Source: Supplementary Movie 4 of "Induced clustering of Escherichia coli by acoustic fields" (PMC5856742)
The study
The authors put swimming E. coli in a sealed chamber between two parallel plates and use an ultrasonic standing wave (2.1 MHz, 20 Vpp) to push the cells towards a nodal plane about 185 µm from the plate. They film the cells with the field on and after it is switched off.

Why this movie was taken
It belongs to the long-confinement experiments (approximately 3 hours in the trap), in which the field is then switched off and later on again. The strain is RP437-pZA3R-YFP, wild type for chemotaxis and carrying a YFP plasmid, in a motility buffer that prevents division. Bacteria appear bright on a dark background; this is probably YFP signal, but the paper does not state the imaging channel. Single panel, grey scale, one focal plane viewed through the quartz reflector. An on-screen label gives the field state; the opening one reads "Confined bacteria (Field on)". Recorded at 30 frames/s; no clock is printed and playback speed is not stated. Scale bar 100 µm.

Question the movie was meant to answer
After long confinement, how are the bacteria distributed, and does this change when the field is switched?

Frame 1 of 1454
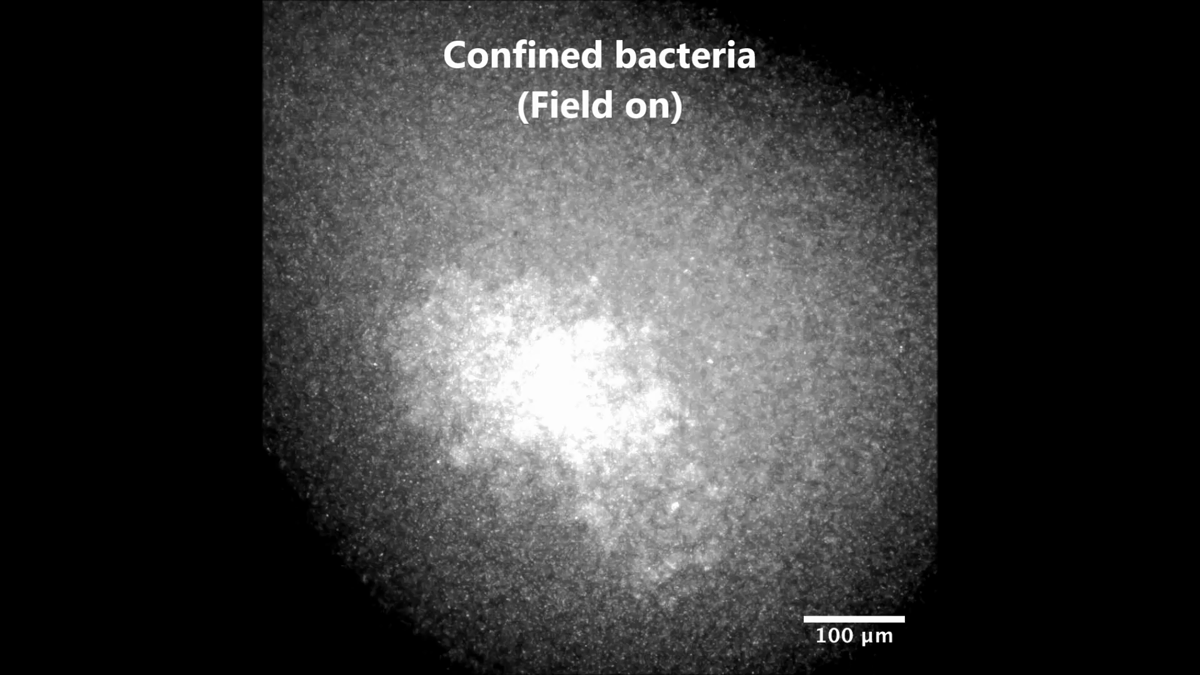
These are *E. coli* that normally swim as a random walk: a bundle of flagella, turned by proton-driven motors, pushes each cell forward in runs, and phosphorylated CheY makes the motors switch and the cell tumble. This strain keeps its chemoreceptor pathway, so it can bias its runs along chemical gradients. The standing wave adds a radiation force that pushes cells towards the nodal plane, and weaker forces within the plane can gather them sideways. Switching it off will test whether cells held for about three hours still swim well enough to disperse, or stay together by adhesion or chemotaxis.

With the field on, the population is strongly uneven. A dense, patchy aggregate roughly 250–300 µm across sits within a thinner lawn of cells seen as separate specks. Its core is saturated, so density there cannot be read, and uneven illumination may dim the periphery, but it would not produce the ragged, lumpy edge. Because the buffer prevents division, the aggregate must come from cells relocating rather than growing. Acoustic trapping is the likely main cause; attraction to secreted signals or cell-to-cell sticking could add to it. One still frame cannot show which cells are swimming.

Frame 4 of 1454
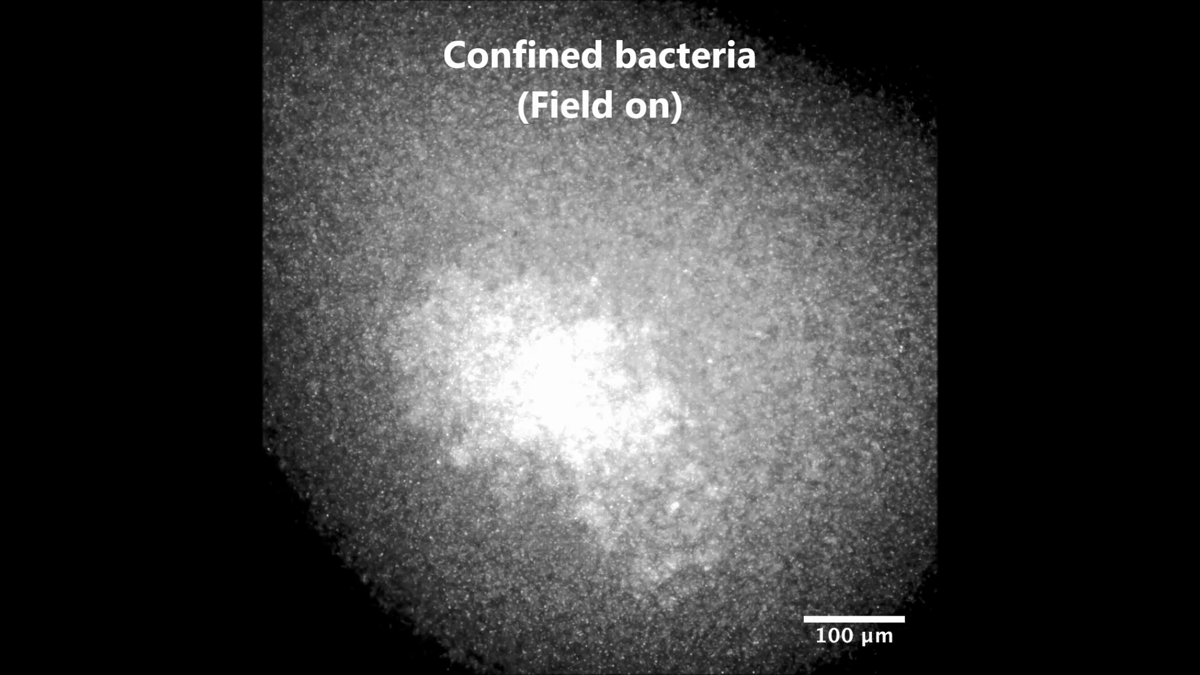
The aggregate holds its place and form over these three frame steps, about 0.1 s if playback is real time: the ragged edge and the small clumps beside the core keep the same outlines. That fits a population held in a standing pattern by the steady field, but the interval is too short to tell trapping from adhesion. *E. coli* typically swims at 20–30 µm/s, so a running cell would cover only 2–3 µm, far too little to reshape a mass hundreds of micrometres wide.

In the surrounding lawn nearly all specks also keep their places, and over 90% of the fine pattern persists. Running cells would already have moved by about their own length, so few cells here are likely to be running, though 0.1 s is a short test. The lawn also brightens broadly, by about a tenth, out to the ragged margin of the cell layer. Cells could not have gathered or made YFP that fast, so this is probably a lamp or exposure fluctuation.

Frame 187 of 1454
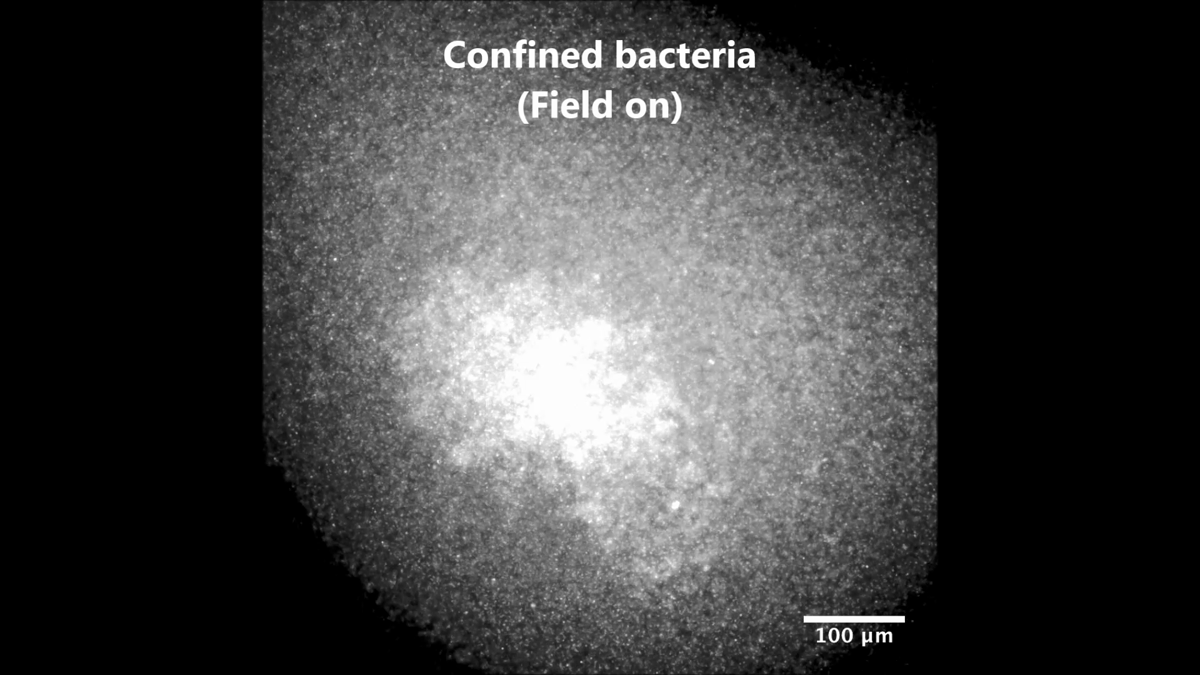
The aggregate keeps its form while the cells around it slowly jostle, so the population contains a packed fraction and a looser one, neither of which is visibly running. Over these 183 frames, about 6 s if playback is real time, the specks in the thinnest lawn form a new pattern, while a fifth to a third of the pattern persists elsewhere. The change is slow: followed from frame to frame, specks typically shift only 1–2 µm in 0.6 s, where a run at 20–30 µm/s would cover 12–18 µm. This is closer to Brownian motion, with slight drift added, than to swimming.

The lumpy core margin and a compact bright clump in the looser tail stay put; only the tail's fainter texture shifts. Exchange of swimmers could preserve the overall shape, but would tend to scramble such fine lumps. Many aggregated cells are therefore probably non-motile, jammed, or stuck to one another or a wall, perhaps after being gathered acoustically. With the field still on, adhesion cannot be separated from trapping.

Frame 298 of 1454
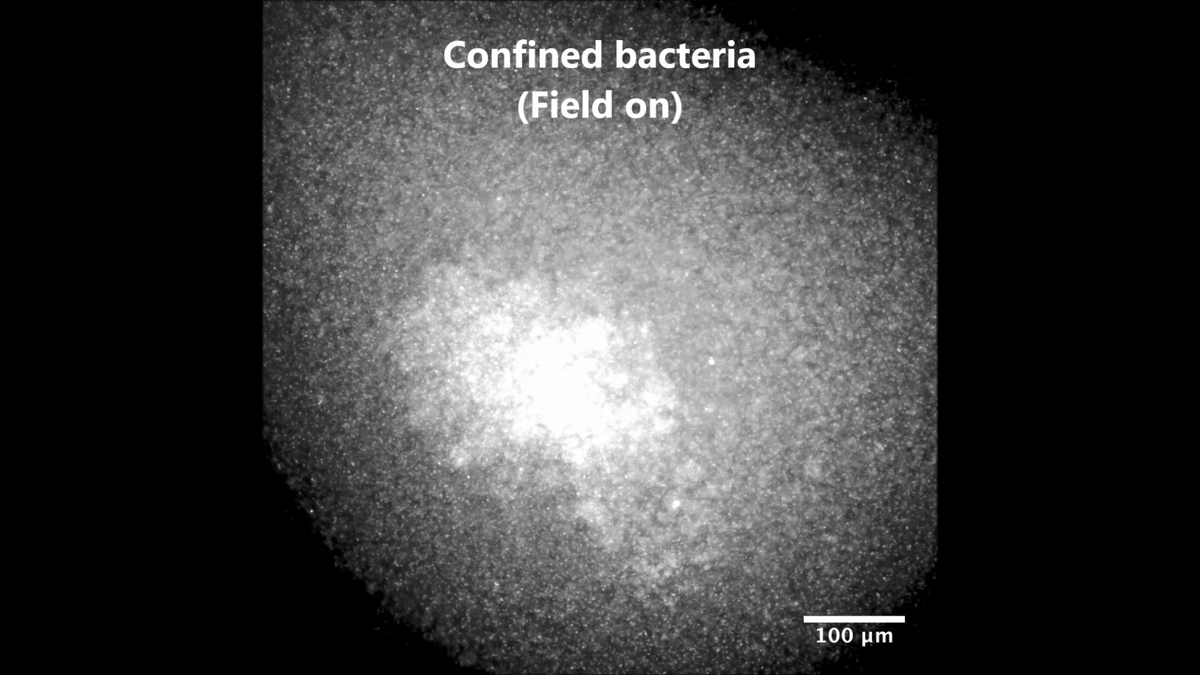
The confined population looks close to a steady state: the aggregate neither spreads nor gathers over these 111 frames (about 3.7 s if real time), while the cells around it only jostle. Its lobed margin and the compact clump in the tail hold position, and small brightness differences in the lobes are no larger than ordinary flicker.

The surrounding specks still keep about 60–75% of their fine pattern after 0.6 s. A non-motile *E. coli* typically diffuses about 1 µm in that time, whereas a running cell covers 12–18 µm; most specks here move 1–2 µm. In this study's other movies, swimming layers lose nearly all of their pattern in 0.6 s. After long confinement most of these cells have therefore probably stopped running, though a small motile minority is not excluded. The movie does not report why. Oxygen or energy shortage is a guess: in crowded droplets, *E. coli* become immotile where oxygen runs out (PMC12541401). One bright speck beside the core stays fixed, probably a stuck cell or tiny cluster.

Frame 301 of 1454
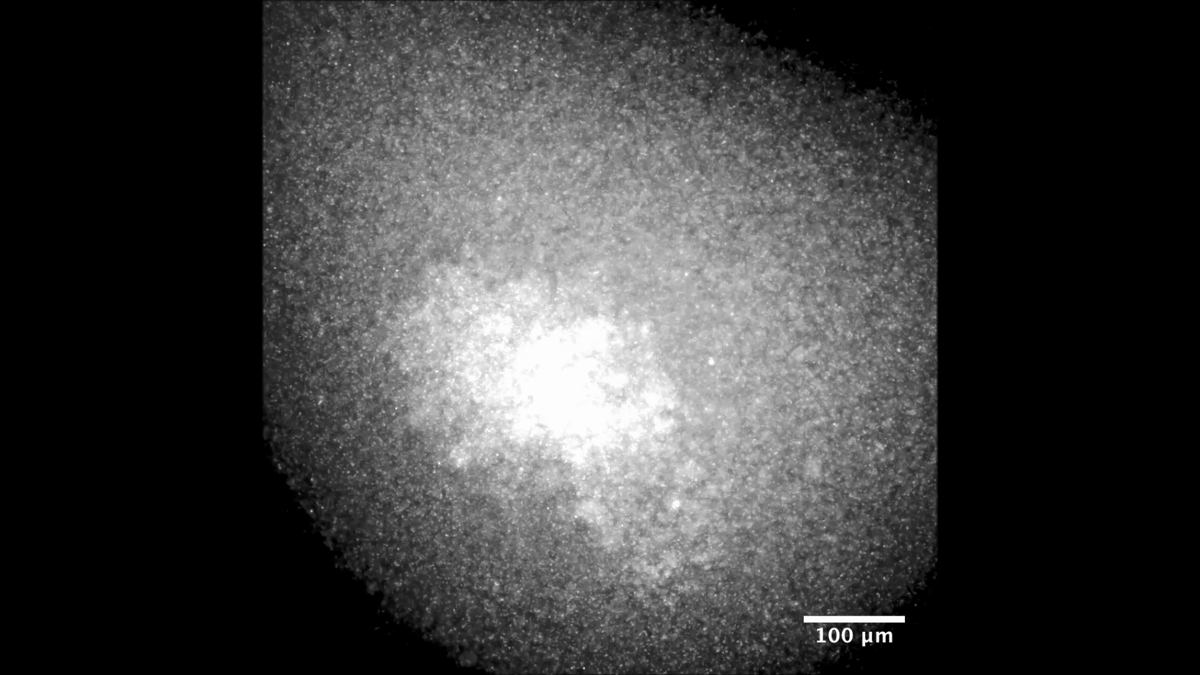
The population shows no collective response over this interval: the aggregate keeps its lobed margin, and the compact clump in its tail stays put. The "Field on" label has gone without a replacement, so the field state here is not stated. Even if the field has just been released, 0.1 s of real time would let a swimmer cover only 2–3 µm, too little for dispersal. An unchanged aggregate therefore does not yet favour adhesion over trapping.

The narrow cell-poor gaps along the aggregate's margin also keep their form, so cells are not shifting together there. In the lawn most specks remain in place, including the one beside the core, with about 85–95% of the fine pattern retained, as in other intervals of this length. The cells are still only jostling, which fits a largely non-running population.

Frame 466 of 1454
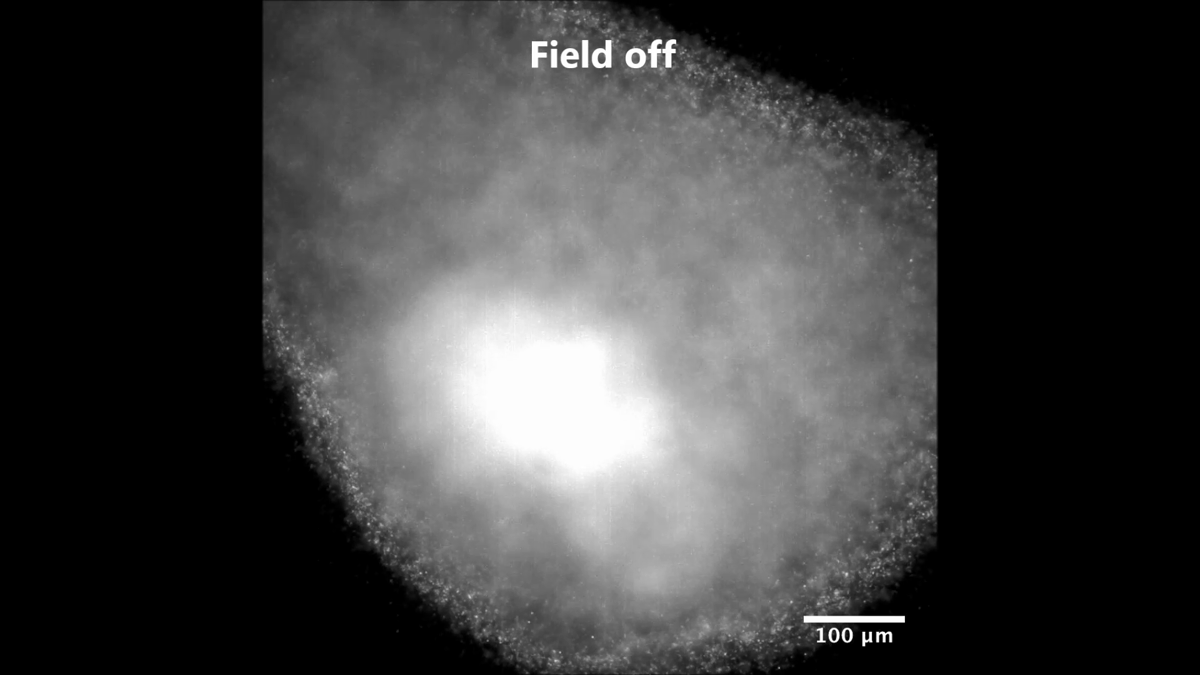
With the field off, the cell layer leaves the focal plane as a collective, starting at its dense middle. Blurring begins about 1.5 s after the last note, if real time, just as the off label appears, and soon reaches single cells across the aggregate and inner lawn; the sharp zone then narrows to a peripheral band about 50 µm wide. Refocusing would not normally spare the rim, and independent swimmers should scatter sideways, yet the broad aggregate outline persists beneath the blur while drifting about 20 µm towards its nearby margin.

Probably the crowded layer, denser than the buffer, sinks as a plume once levitation stops. A lone *E. coli* typically settles well below 1 µm/s, too slow for this. The ragged outer boundary also moves inward by roughly 20–30 µm on its clearest sides, and most cells still in focus move inward at about 4–5 µm/s. This is consistent with fluid drawn behind a sinking centre, though one focal plane cannot show vertical direction.

Because the boundary moves with the cells, it is the edge of the layer, not of the lit field. Loss of sharpness in the tail clump also argues against wall attachment; cell-to-cell adhesion remains possible.

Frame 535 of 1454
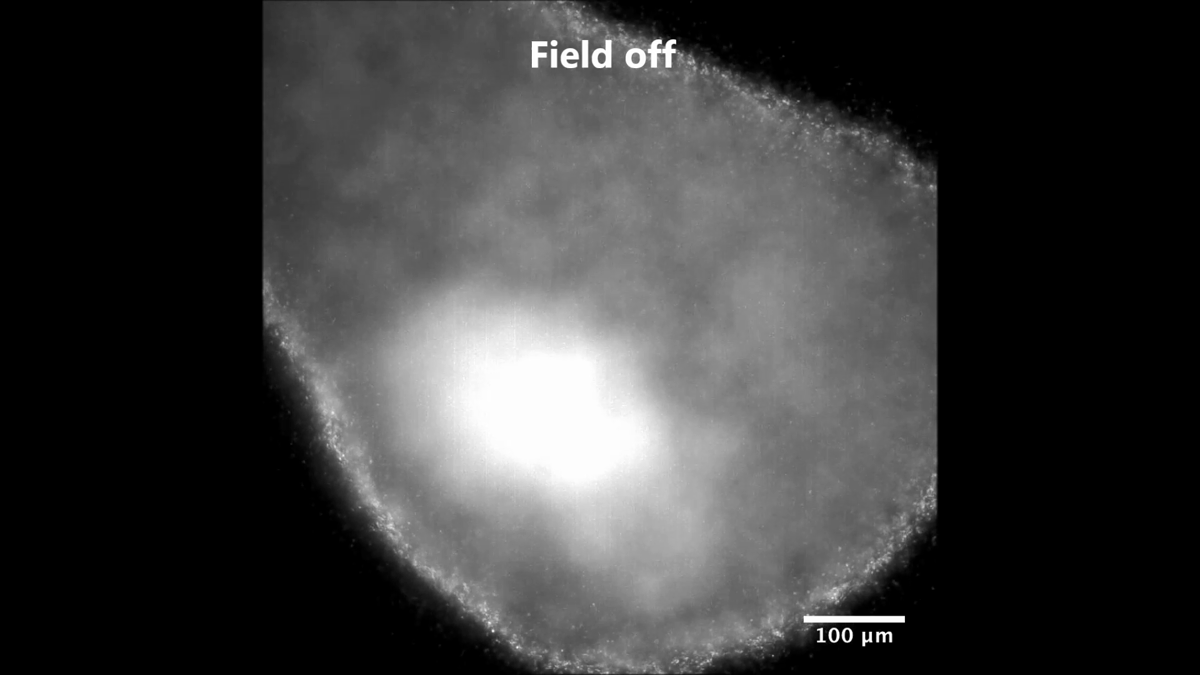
With the field off, the cell layer keeps sinking away from the focal plane instead of dispersing, and the loss of focus now reaches its rim. Over about 2.3 s, if real time, the sharp band thins to a bright rim roughly 20–25 µm wide as its inner cells blur, while the outer boundary retreats only about 5–12 µm, much less than in the previous interval.

Cells still in focus keep moving inward together at about 4–5 µm/s, over nine in ten of them towards the middle, and very few move at run speed. Chemotactic drift can be a few µm/s, but it is built from runs, which are almost absent here. This strengthens the case for bulk flow, with a sinking cell-rich centre probably drawing peripheral cells in behind it. Sparse specks outside the layer's margin are probably stragglers in slower fluid.

The defocused aggregate stays compact, drifting about 13 µm towards its nearby margin while the surrounding lawn dims. Its cells are therefore probably travelling together, though this does not show that they adhere; its saturated core hides internal mixing.

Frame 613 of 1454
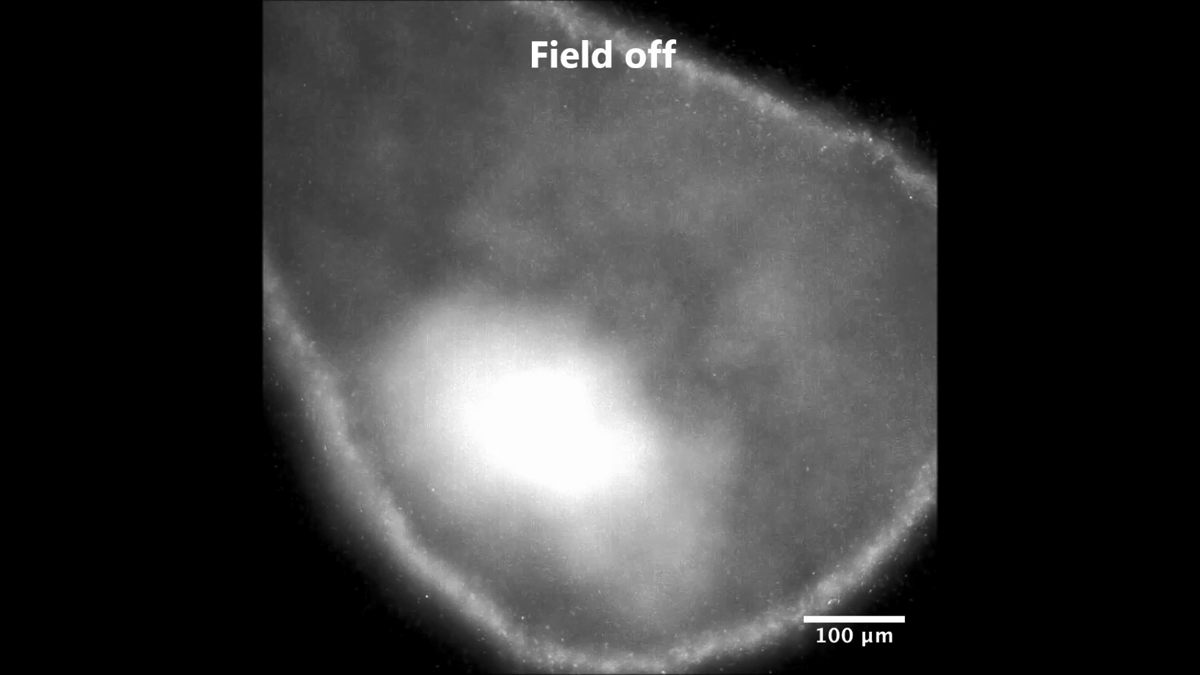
The last part of the layer, its rim, now leaves the focal plane, and the inward retreat of its margin stalls. Within about 2.6 s, if real time, the rim's separate cells merge into a smooth bright band whose crest shifts by roughly 10 µm or less, so the rim probably now moves mainly along the optical axis, following the sinking centre. The band may be bright because the layer's turned-down edge is viewed end-on, stacking cells along the line of sight.

Fine, sharp specks become more evident over the blurred lawn and the aggregate's flanks. Much of that gain arrives in a single step in image quality, so it need not mean cells arriving. The specks drift inward at about 2–4 µm/s and almost none moves at run speed. They are therefore probably cells left behind in the slower fluid and carried by the flow, rather than swimmers escaping.

The aggregate drifts about 15 µm toward the nearby lower margin but remains compact. Escape by swimming is not evident, and most cells are still carried collectively.

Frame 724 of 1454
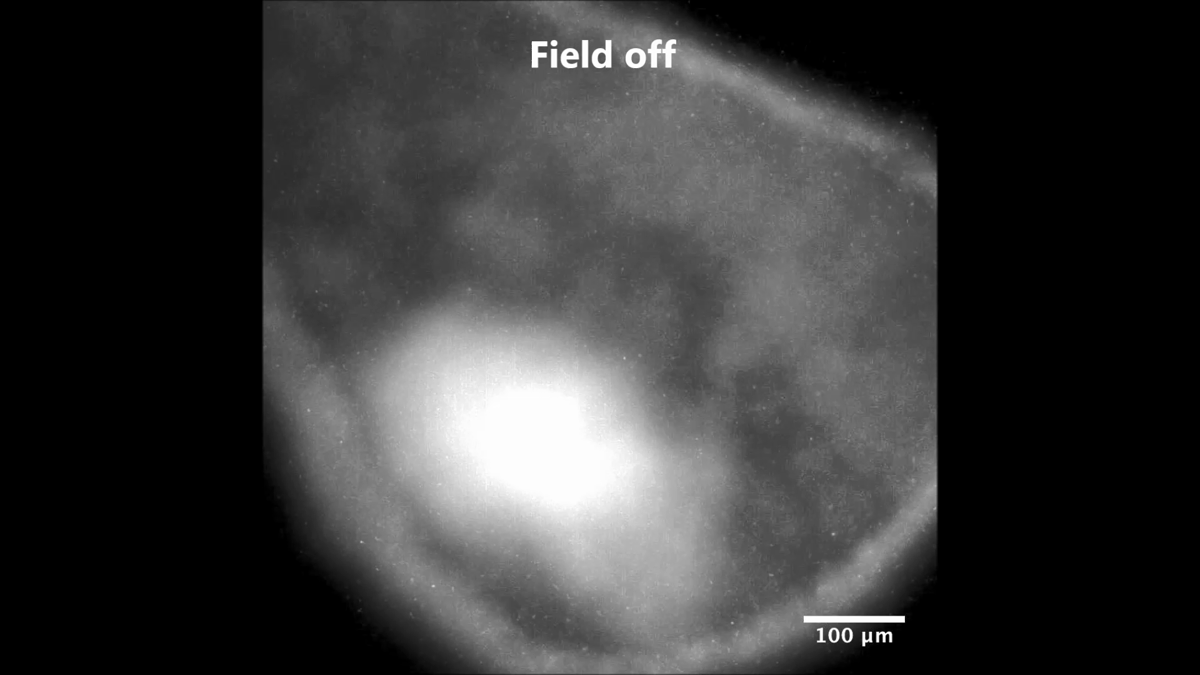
The released layer goes on sinking out of focus, and its deeper rim now begins to spread while the lawn thins unevenly. Over about 3.7 s, if real time, the rim beside the aggregate widens from a narrow band and its crest moves outward by some 25 µm; the opposite rim stays tighter but also shifts outward by about 10 µm, reversing the earlier retreat. The cells nearest the heavy aggregate are therefore probably being carried deeper or faster, though deeper defocus also enlarges outlines.

Darker lanes and patches open steadily in the lawn, mainly on the far side of the aggregate and between it and the near rim. Cells may be draining into denser, faster-sinking regions, as in the plumes of other dense cell suspensions, though deeper defocus could also reveal existing gaps.

Sharp single cells become somewhat more numerous across the vacated plane. They drift inward at about 2 µm/s, far slower than a run, while the rim beneath spreads. Inflow above and outflow below would fit a recirculating plume, as described for *Bacillus subtilis* (PMC12806025), although depth is not seen here. The aggregate remains compact, drifting about 15 µm.

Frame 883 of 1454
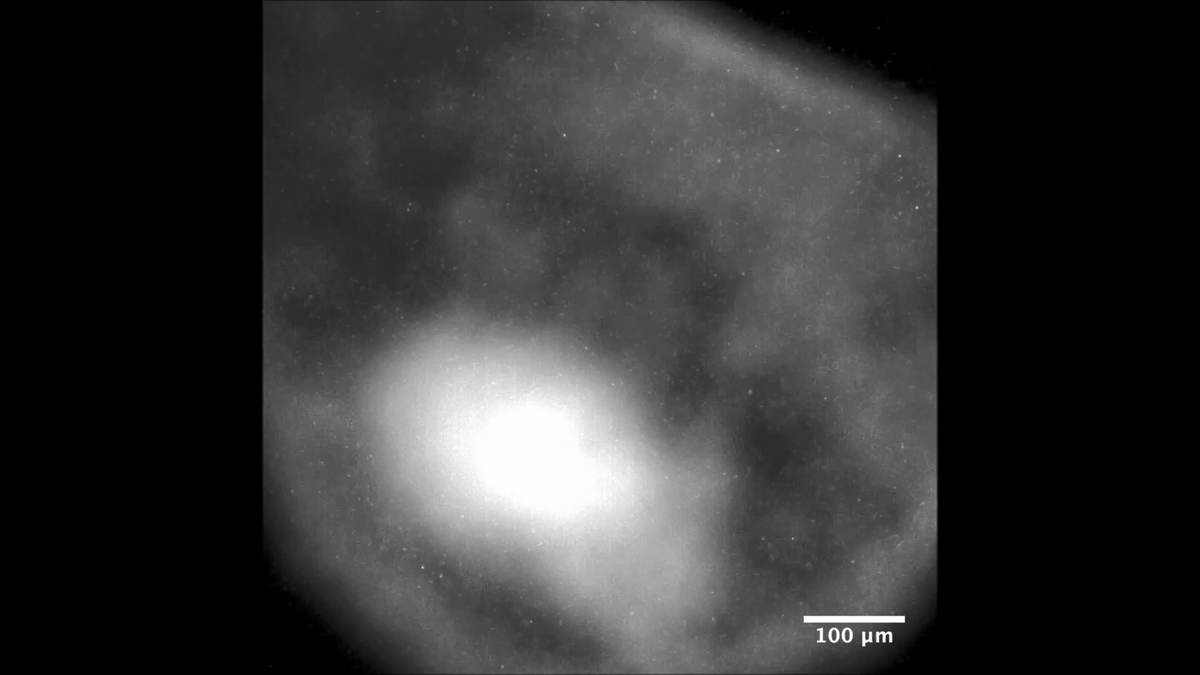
The collective sinking continues and the layer goes on spreading at depth, though defocus alone enlarges outlines. Over about 5.3 s, if real time, the rim opposite the aggregate not only blurs but shifts outward by about 20 µm. Beside the aggregate, the rim dissolves into a broad haze. Sinking cells are probably being turned sideways, either within a recirculating plume or on nearing the lower plate.

Two bright specks in the near rim stay in focus and creep inward together by less than 10 µm, keeping their spacing. That suggests passive carriage, and the other sharp specks in the vacated plane likewise drift inward at about 2 µm/s with almost none moving at run speed. They are therefore probably stragglers in fluid still drawn inward while deeper cells spread.

The aggregate drifts about 15 µm towards its nearby margin but stays compact, so most of its cells have not dispersed. The "Field off" label has now gone, so the field state is no longer stated; the outward shift began while it was displayed.

